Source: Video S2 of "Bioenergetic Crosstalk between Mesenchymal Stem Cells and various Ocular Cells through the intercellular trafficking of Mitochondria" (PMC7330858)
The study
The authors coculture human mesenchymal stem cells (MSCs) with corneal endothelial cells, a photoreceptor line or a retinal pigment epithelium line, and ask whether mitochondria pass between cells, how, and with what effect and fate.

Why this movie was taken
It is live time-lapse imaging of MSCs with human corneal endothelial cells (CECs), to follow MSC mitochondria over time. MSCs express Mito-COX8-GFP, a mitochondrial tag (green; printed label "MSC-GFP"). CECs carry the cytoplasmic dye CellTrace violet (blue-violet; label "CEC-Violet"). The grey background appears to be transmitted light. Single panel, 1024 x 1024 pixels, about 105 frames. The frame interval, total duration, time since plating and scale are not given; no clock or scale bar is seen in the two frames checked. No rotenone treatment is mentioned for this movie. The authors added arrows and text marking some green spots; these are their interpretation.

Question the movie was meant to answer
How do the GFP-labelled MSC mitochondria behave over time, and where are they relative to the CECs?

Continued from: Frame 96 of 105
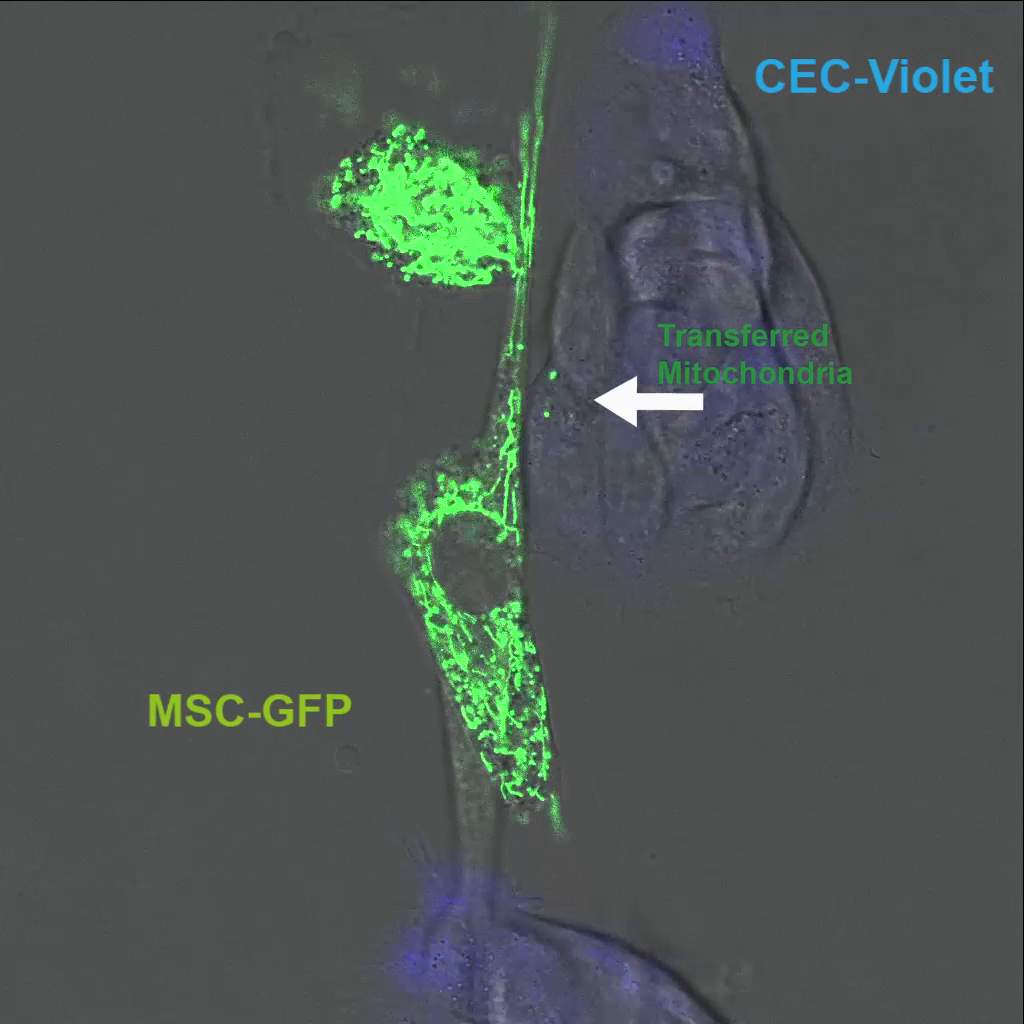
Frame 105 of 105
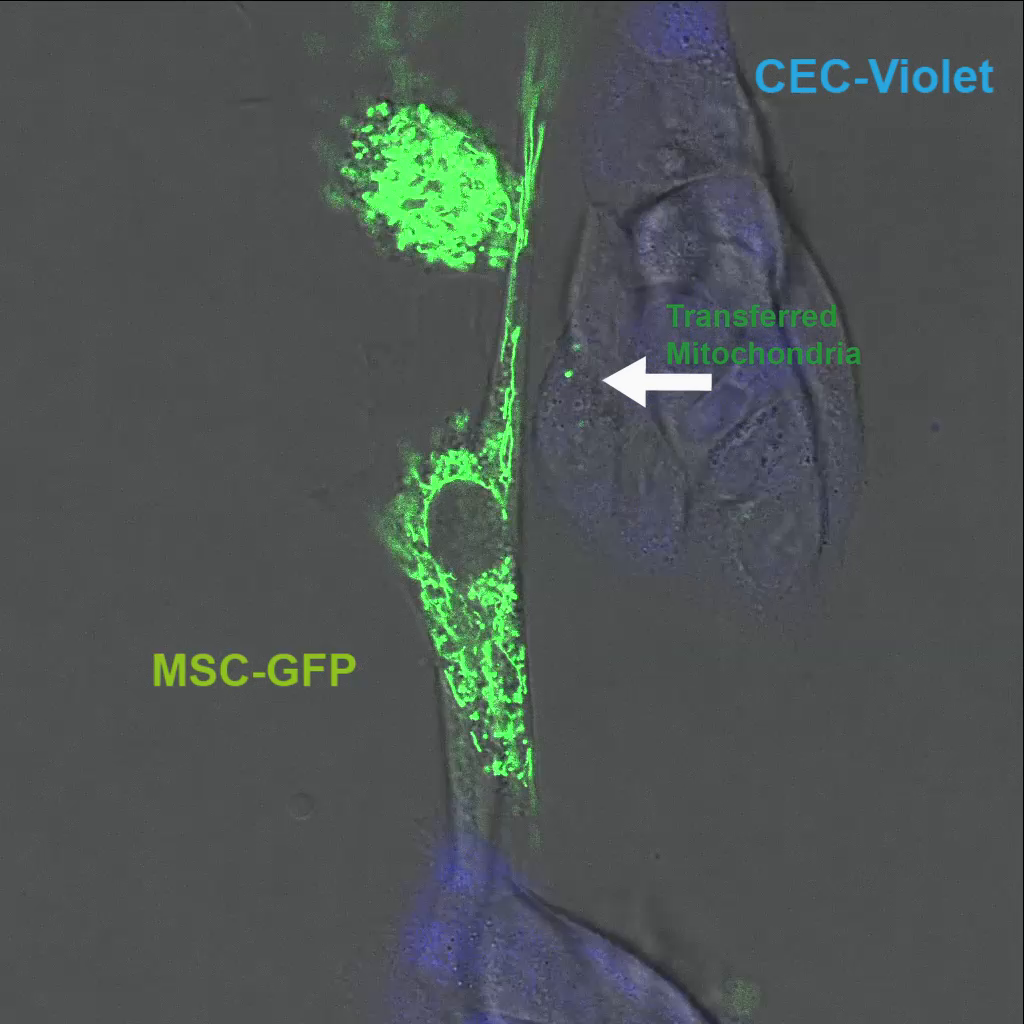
The upper CEC draws its flank away from the lower MSC's strap, exposing a narrow strip of substrate between them. Its two marked puncta travel with it, and somewhat farther than the cell itself, with no GFP thread back to the strap. The lower punctum now lies clearly inside the CEC's outline; the upper one first darts forward and brightens, then rides right at the notch in the cell's edge and lies only just inside it at the end. A thin MSC margin can hardly hold them across bare substrate, so the CEC probably owns them, although adhesion to its surface is not excluded, least of all for the upper one. They move apart as the upper one darts, then draw closer together, and the upper one fades at the end, probably leaving focus again.

A small third punctum shows briefly below the pair. Another, deeper in the island, stays visible through most of the second half of the interval and is gone at the end, while one at the lower island's outer edge flickers on and off, as it has before. None has a visible path from an MSC, so earlier-acquired material entering focus is likelier than new transfer.

The lower MSC keeps its mitochondria in parallel files, while the upper MSC regains faint forward tubules. The MSCs thus retain dynamic networks, whereas the CEC puncta stay round and isolated; their entry route and whether they function remain unseen.

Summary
Two overlapping MSCs reorganise and move their mitochondria beside CECs that hold a few GFP puncta. Fusion and fission set mitochondrial form in other cells; here, microtubule transport and actomyosin contraction probably set position. At frame 1, tubules and round mitochondria coexist in the MSCs, and puncta already lie within a lower-island CEC. By frame 29 a tubule has reached over the foot of the upper island, withdrawn and reached again, while a separate leading process has advanced and then snapped back. From frames 29 to 64 the MSC bodies advance, leaving a tail beside the lower island without visible mitochondria, and that island carries most of its puncta out of the field. At frames 52-56 the upper CEC spreads a thin CellTrace-tinted margin against the MSC while a border tubule breaks up into beads. A hazy spot in that margin at frame 57 is a sharp round punctum by frame 60; smaller ones join it from frame 66. At frame 84 mitochondria surround two clear zones, and at frame 89 the upper MSC abruptly releases its rear, favouring two cells. By frame 105 the lower MSC holds axial mitochondrial files, while the upper CEC has drawn away with its puncta.

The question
The movie answers partly. It clearly shows MSC mitochondria as dynamic networks that extend, withdraw, compact and align as the cells move (frames 1, 29, 64, 84, 105). Most stay in the MSCs, including most tubules that overlap CEC borders. A few GFP puncta lie within CEC outlines: in the lower island from frame 1, and in the upper CEC from its tinted margin at frame 60 to frame 105, across bare substrate from the MSC. This supports the authors' transfer label. Frames 53-60 bracket the likeliest moment of transfer, but no bead is seen crossing, so the route is unseen and cargo rising into focus remains possible. One focal plane cannot exclude surface attachment, and GFP alone cannot show that the puncta are intact mitochondria.

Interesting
GFP puncta in CECs stay round and isolated, while MSCs keep tubules (frames 1, 29, 105). They could be fragmented mitochondria or cargo in endolysosomes. The authors' companion movie of CECs with labelled lysosomes favours the second for many of them, because most GFP-bright spots there overlap the lysosome label. That is a different culture, so the contrast is clear here but its cause is uncertain. Z-stacks with LAMP1, a CEC mitochondrial marker and a membrane-potential dye would test this.

The upper CEC spreads its margin onto the MSC just as a tubule there breaks up, then keeps puncta when it pulls away (frames 52-105). Contact followed by separation might leave cargo behind; trogocytosis passes membrane fragments between touching cells elsewhere [PMC7956485]. Retention is fairly secure, the mechanism a guess. Fast volumetric imaging with a membrane label on the MSCs, plus actin or endocytosis inhibitors, could catch it.

The lower MSC's tail stays attached beside the lower island after its mitochondria withdraw (frames 53-105). This could be MSC-CEC adhesion or slow substrate release. Attachment is clear, its partner uncertain. Cadherin and paxillin staining, or laser cutting of the tail, would distinguish them and show whether mitochondrial retreat limits donation.

